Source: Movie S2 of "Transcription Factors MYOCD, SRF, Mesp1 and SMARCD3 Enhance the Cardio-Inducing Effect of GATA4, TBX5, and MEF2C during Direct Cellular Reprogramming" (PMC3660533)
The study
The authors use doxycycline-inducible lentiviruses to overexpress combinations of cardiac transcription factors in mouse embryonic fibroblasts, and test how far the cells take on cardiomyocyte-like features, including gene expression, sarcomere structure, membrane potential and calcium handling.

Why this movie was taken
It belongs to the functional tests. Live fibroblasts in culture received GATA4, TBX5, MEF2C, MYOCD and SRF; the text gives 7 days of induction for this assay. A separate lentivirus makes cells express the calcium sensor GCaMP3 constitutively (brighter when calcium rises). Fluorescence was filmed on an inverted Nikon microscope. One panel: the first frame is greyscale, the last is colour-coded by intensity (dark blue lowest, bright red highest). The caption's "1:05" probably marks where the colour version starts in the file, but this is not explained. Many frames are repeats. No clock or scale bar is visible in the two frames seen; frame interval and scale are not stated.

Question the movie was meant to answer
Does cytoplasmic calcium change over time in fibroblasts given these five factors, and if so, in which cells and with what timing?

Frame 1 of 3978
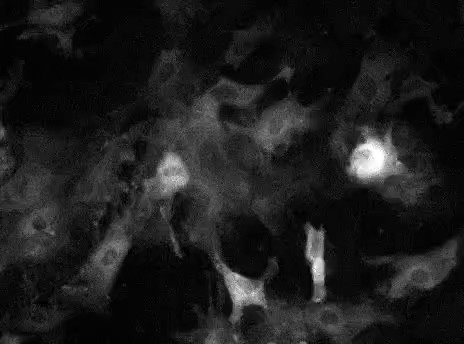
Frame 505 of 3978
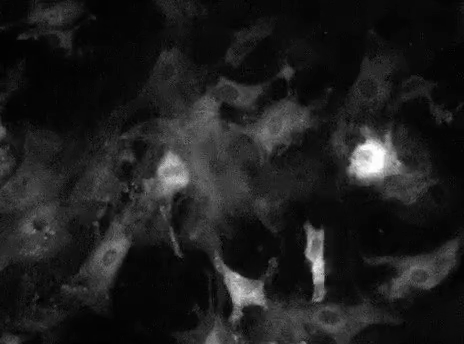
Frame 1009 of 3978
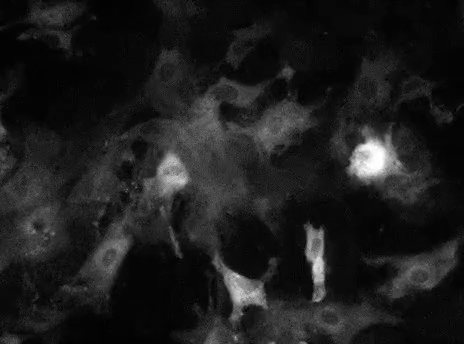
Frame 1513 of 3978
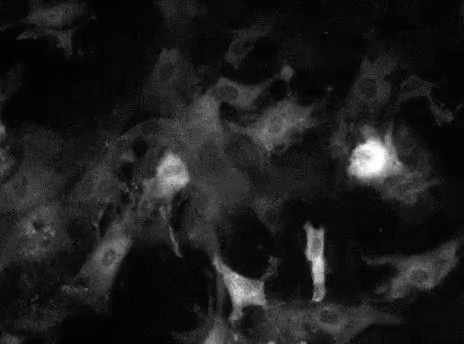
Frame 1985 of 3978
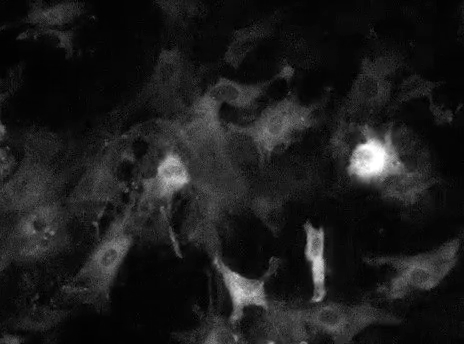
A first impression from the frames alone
The same calcium path has a direction-dependent delay, mostly at one point. The two waves use the same sites in opposite order but take different times. The first leaves the arm's end near 113, is in the strand by about 135 to 170, and reaches the lower-edge cell near 210 to 240. The second starts in the lower-edge cell near 1317, reaches the arm's base by about 1390 to 1415, and the arm's widened end rises sharply only near 1570 to 1590. The downward trip takes about 100 to 130 frames and the upward trip about 250 to 270, and most of the extra time is spent at the arm's base. In excitable systems a narrow source feeding a wide sink conducts late or fails, while wide to narrow is easy. This asymmetry fits that rule. A partly refractory arm, or a junction that passes calcium or IP3 better one way, would also fit. With only two waves, ordinary variation is not excluded.

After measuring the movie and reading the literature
Calcium wave stalls going one way only
In one field of reprogrammed fibroblasts, the one calcium wave that ran down a thin strand left a wide flap in under a second, while the one wave that ran up it stalled at the same neck for about five seconds before the flap lit; two waves cannot show that direction is the cause.

The deciding test, many waves started at each end, cannot be run here: there is one wave in each direction, on one path, in one field.

What is seen is clear. A thin flap, a narrow strand and a lower-edge cell share a calcium path. The first wave starts in the flap and runs down. The second starts in the lower process and runs up, then halts at the arm's base. Arm to base takes 21 frames down and 160 up. Fig. 6I shows tall peaks at the same times as the central cell here, so the file plays at about 30 frames per second and the stall lasts about 5 seconds. The gap holds at three rise levels, after drift correction, and with the base left out. The colour half, a re-encoding of the same recording, agrees; glow from the flap is far too small. The bright branched cell is silent: the path is a separate flap and strand crossing its tip.

During the stall the site just past the front brightens slowly. Then the arm fires and the flap lights from base to tip. This makes it likely that the strand wave set off the second flap flash. A chance flash in that window has a 7-14% probability (inference).

The cause is untested. A narrow source loading a wide sink fits the place of the stall, where the lit width begins to grow. But three measurements go against width alone. The strand is also slower upward where its width hardly changes. At its lower end most of the downward delay lies before the widening, and the colour half shows none at the widening. Both waves weaken as they travel, so direction cannot be told from distance from the start. A poor contact between two cells at the base would look the same. Same-direction passes in Movie S3 differ by at most 20% over three segments, but in another cell under other factors. A refractory flap is unlikely: it had rested over 1100 frames.

The paper plots the central cell and speaks of single cells or small groups flashing; nothing found in its text or Fig. 6 describes conduction along this path. The nearest work opened describes one-way electrical conduction where a small strand meets a large sink. What is left as new is a single, well-resolved example in slow calcium waves. Uncaging at either end, with membrane and connexin stains, would decide it.

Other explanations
1. Weak or one-way contact between two cells at the base (~25%). For: sharp stall at one place. Untested: no membrane or connexin stain. The paper saw no Cx43 between transduced MEFs and NRVMs, which says nothing about this contact.
2. Each wave weakens and slows with distance from its own start (~20%). For: both waves lose amplitude and both are slow late, at opposite ends; with one wave per direction, direction and distance from origin cannot be separated. Against: the strand top, still bright at 38, precedes a stall far longer than any delay in wave 1.
3. Ordinary variation in latency (~15%). For: n=1 per direction. Against: S3 segments differ by at most ~20%, but in another cell under other factors and in only two passes.
4. Coincident independent flap flash (~10-12% against triggering). Two flashes in 1985 frames give a 7-14% chance of one in a ~150-frame window (inference). Against: creep, and a base-first start unlike wave 1.
5. Partly refractory arm (<5%): flap at baseline for over 1100 frames.
6. Pacing by the central cell (<5%): the two flap onsets fall at different beat phases, n=2.
7. Drift, display, blur or splicing: excluded at this size.

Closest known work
Nearest opened: PMC4217357 (review): a small strand feeding a large sink can block or conduct one way, citing Rohr 1997. Same: direction-dependent conduction at an expansion. Differs: electrical impulse in heart tissue. Left as new: one two-way record of a slow calcium wave, with a seconds-long stall in one direction, in reprogrammed fibroblasts.
PMC2928752 (opened at search terms, a check, model): calcium waves through nonlinear gap junctions in astrocytes; its references include asymmetric Cx43 gating. Differs: no direction-dependent delay in the passages returned.
PMC3935923 (opened at search terms): GCaMP reporter in reprogrammed MEFs; the passage returned does not treat conduction.
PMC5640625, PMC6312409, PMC3817246, PMC7758443: titles and openings only. PMC6131446: could not be opened.
Ten searches of open titles and abstracts; older closed papers not covered.

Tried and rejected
Splicing or repeats, drift, colour display, glow from the flap, signal from the bright branched cell and a refractory flap do not explain the stall. My earlier idea that the lower end of the strand confirms the width rule was tested and dropped: most of that delay lies before the widening, and the colour half shows none at it. Back-conduction after the second flap flash: the base stays lit but the strand keeps falling. S3 and S4 showed no path crossed both ways. The mid-strand 25% time for wave 1 was unstable (±52) and not used.

